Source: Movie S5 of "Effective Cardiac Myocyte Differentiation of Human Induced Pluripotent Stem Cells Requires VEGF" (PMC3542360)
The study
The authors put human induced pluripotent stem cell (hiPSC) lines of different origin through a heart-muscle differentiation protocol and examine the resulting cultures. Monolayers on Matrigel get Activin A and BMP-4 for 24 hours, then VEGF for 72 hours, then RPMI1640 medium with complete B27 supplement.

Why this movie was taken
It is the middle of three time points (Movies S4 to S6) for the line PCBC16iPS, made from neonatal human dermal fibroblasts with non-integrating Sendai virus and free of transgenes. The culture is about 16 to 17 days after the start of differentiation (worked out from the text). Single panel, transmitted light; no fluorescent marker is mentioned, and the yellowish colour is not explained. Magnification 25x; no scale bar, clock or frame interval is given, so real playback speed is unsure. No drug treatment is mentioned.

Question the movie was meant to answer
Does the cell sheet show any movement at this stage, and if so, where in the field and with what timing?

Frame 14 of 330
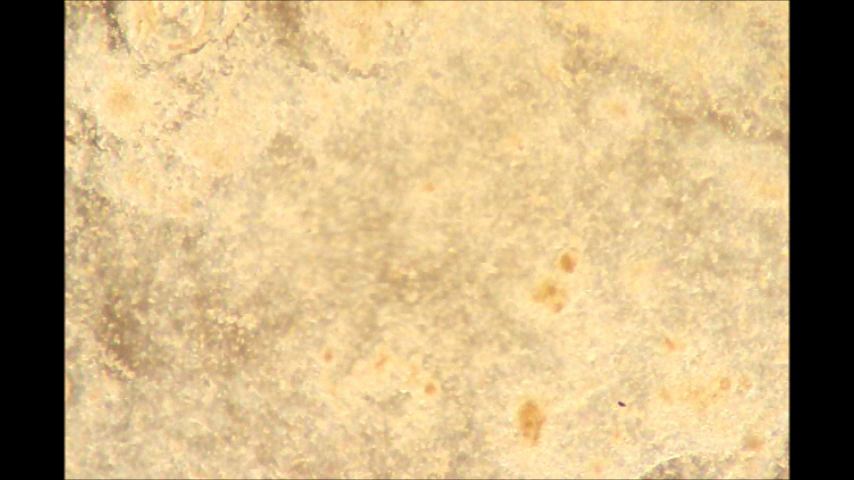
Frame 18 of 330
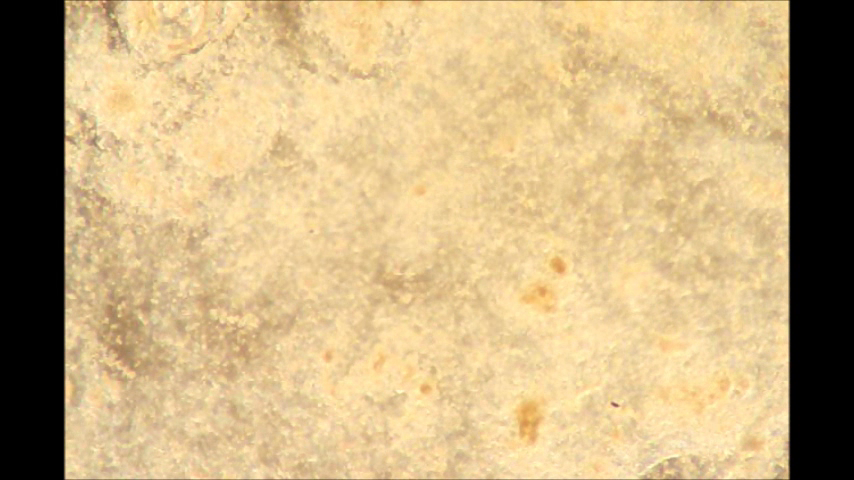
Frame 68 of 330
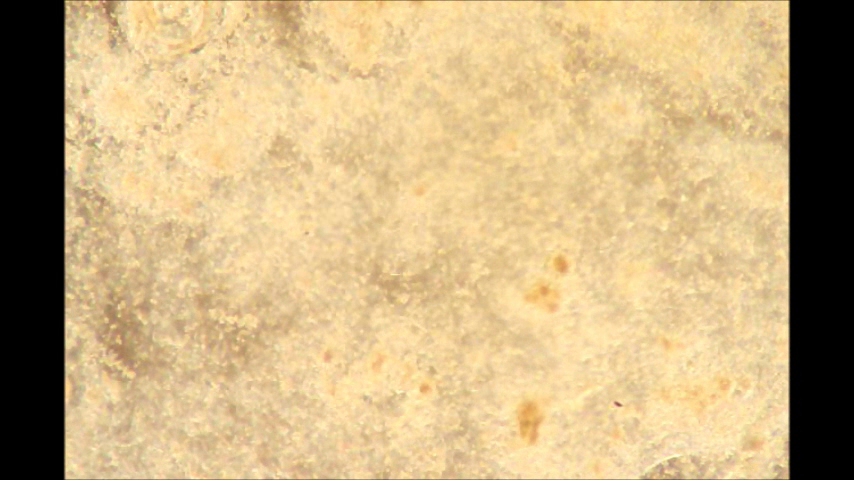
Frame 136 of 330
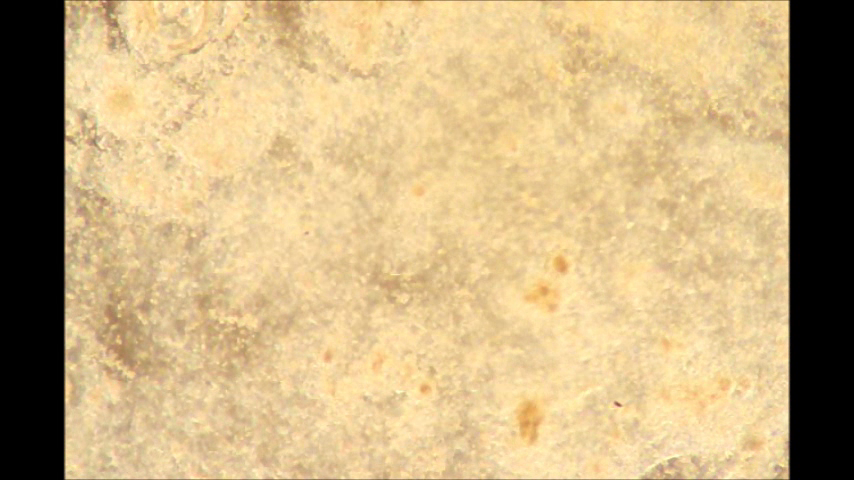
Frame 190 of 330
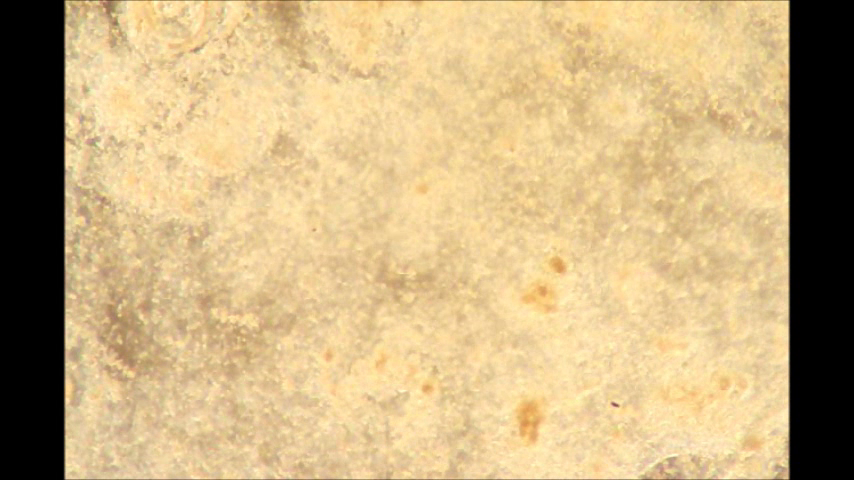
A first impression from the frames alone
Mechanical activity takes a large share of the beat to cross the field. Seen: margin, dark mark, central mark and paired bodies reach their pulled limits in that order, over about six to eight frames of a cycle of about 17, so the lag is over a third of the cycle. The order recurs to the end. Established: well-coupled heart tissue usually activates a small field almost together relative to its beat interval. Inference: the lag could mean slow conduction through immature or sparse gap junctions or mixed non-muscle cells, a winding path of excitation, or delayed force in a stretched, viscous sheet. Without scale or frame interval no speed can be given.

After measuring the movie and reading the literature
Beat crosses young heart-cell sheet as slow wave
In one movie of a young sheet of human stem-cell-derived heart muscle, the movement of every beat sweeps from left to right and takes about 40 to 50 percent of the beat interval to cross the picture; whether the electrical signal is equally slow was not recorded.

What is missing comes first: no voltage or calcium was recorded in this field, so the cause of the lag is untested.

The lag itself is real. About every fifth frame of the file is a duplicate. With these removed the sheet beats every 13.74 unique frames, about 17.1 file frames. Landmarks reach their leftward limit in the stated order: left margin, dark mark, central mark, paired bodies. Margin to paired bodies takes about 6.7 file frames, 0.39 of a beat, in all 18-19 measured beats. Timed by the opposite limit the lag is 0.36. Optical flow, an independent method, gives a smooth gradient of half a cycle over 660 pixels, continuing past the paired bodies. The upper corners barely move, so this is tissue and not the stage.

The interpretation cannot be settled. Tissue can be dragged by its neighbours, so local shortening was measured too. In this movie its phase moves left to right through intermediate values, and shortening is strong on the far side. That favours slow activation, about 60%. But the two ends sit flat and half a cycle apart, as they might if one region shortens while another is stretched between fixed edges. The day-11 movie warns further: its displacement lag is only 0.17 cycle, yet its horizontal shortening spans 0.51 cycle in two groups, and its areal shortening is not monotonic. Motion there does not read out activation cleanly. Published sheets show the same mismatch.

In the same line, a lag over a third of a beat appears in 2 of 3 movies: this one and one strip of the day-2 movie, not along a row on day 11. Three movies of the other line move too little to test. An apparent speed-up with age is not claimed, because it rests on one field per day and the day-11 strain contradicts it.

The source paper does not report the lag; its text and Figures 5 and 7 cover contraction, staining and single-cell potentials. The nearest paper measured about 35 mm/s on day 18 in stem-cell-derived sheets, rising to 120 by day 28. Slow spread in young sheets is therefore expected, and the reader's standard of near-simultaneous activation belongs to mature tissue. What is left as new is the lag share in this one dish.

A circulating wave outside the field would explain the fast, regular beat (12%), but no core is visible and a pacemaker fits equally well. Voltage imaging with contraction blocked would decide.

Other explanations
1. Mostly mechanical lag: passive stretch and delayed force in a viscous, edge-fixed sheet with faster excitation. About 0.25. For: half-cycle opposition of the ends, the S6 conflict, and published mismatch of contraction and electrical order. Against: intermediate shortening phases between the ends and strong strain across S5. No passive-sheet simulation was run, so this is not excluded.
2. Regional differences in contraction time course. About 0.12. For: the margin waveform is sharper than the near-sinusoidal centre, and the lag differs between the two limits (0.39 against 0.36 cycle). Against: both limits keep the same overall order.
3. Artefact of duplicates, rolling shutter, drift. About 0.03. Duplicates were removed; corners are still; the delay runs mostly along x, not by row.
Re-entry is a possible source of a slow wave, not a rival; see novel case.

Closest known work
Nearest: PMC5339708 (opened in passages): human embryonic stem-cell cardiomyocyte monolayers on electrode arrays, conduction about 35 mm/s on day 18, up to 120 mm/s on day 28. Same: slow propagation in young sheets. Differs: electrical, another line, calibrated.
PMC7511828 (opened in passages): field potential and motion together in hiPSC-cardiomyocyte sheets; excitation crosses one way, spontaneous contraction starts at several sites; 0.19-0.23 m/s at 44-66 days. Same: motion waves. Differs: older, faster sheets; warns against reading electrical order from motion.
PMC10850789 (opened in passages): engineered closed-loop hiPSC tissue with self-started circulating waves, 220 bpm against 32 bpm.
PMC9299844 (opened in passages; abstract): multiphasic contraction profiles of hiPSC-cardiomyocyte monolayers on rigid surfaces.
Left as new: only the measured lag share (0.39-0.50 of a beat) in this line's day-6 movie.

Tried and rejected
Stage motion and duplicate frames as the cause (excluded). Border-locked tracker (discarded). A rotating core within the field (none found). Phase maps for S1-S3 (too little motion). A speed in mm/s (no scale or clock). A speed-up with age (S4 about 15, S5 about 106-109, S6 192 to 335 px per unique frame): withdrawn as a finding, because it rests on one field per day, a strip in S4 chosen after seeing its kymograph with a non-monotonic phase, and S6 horizontal-shortening phase that spans as much of the beat as S5 (0.51 against 0.50).

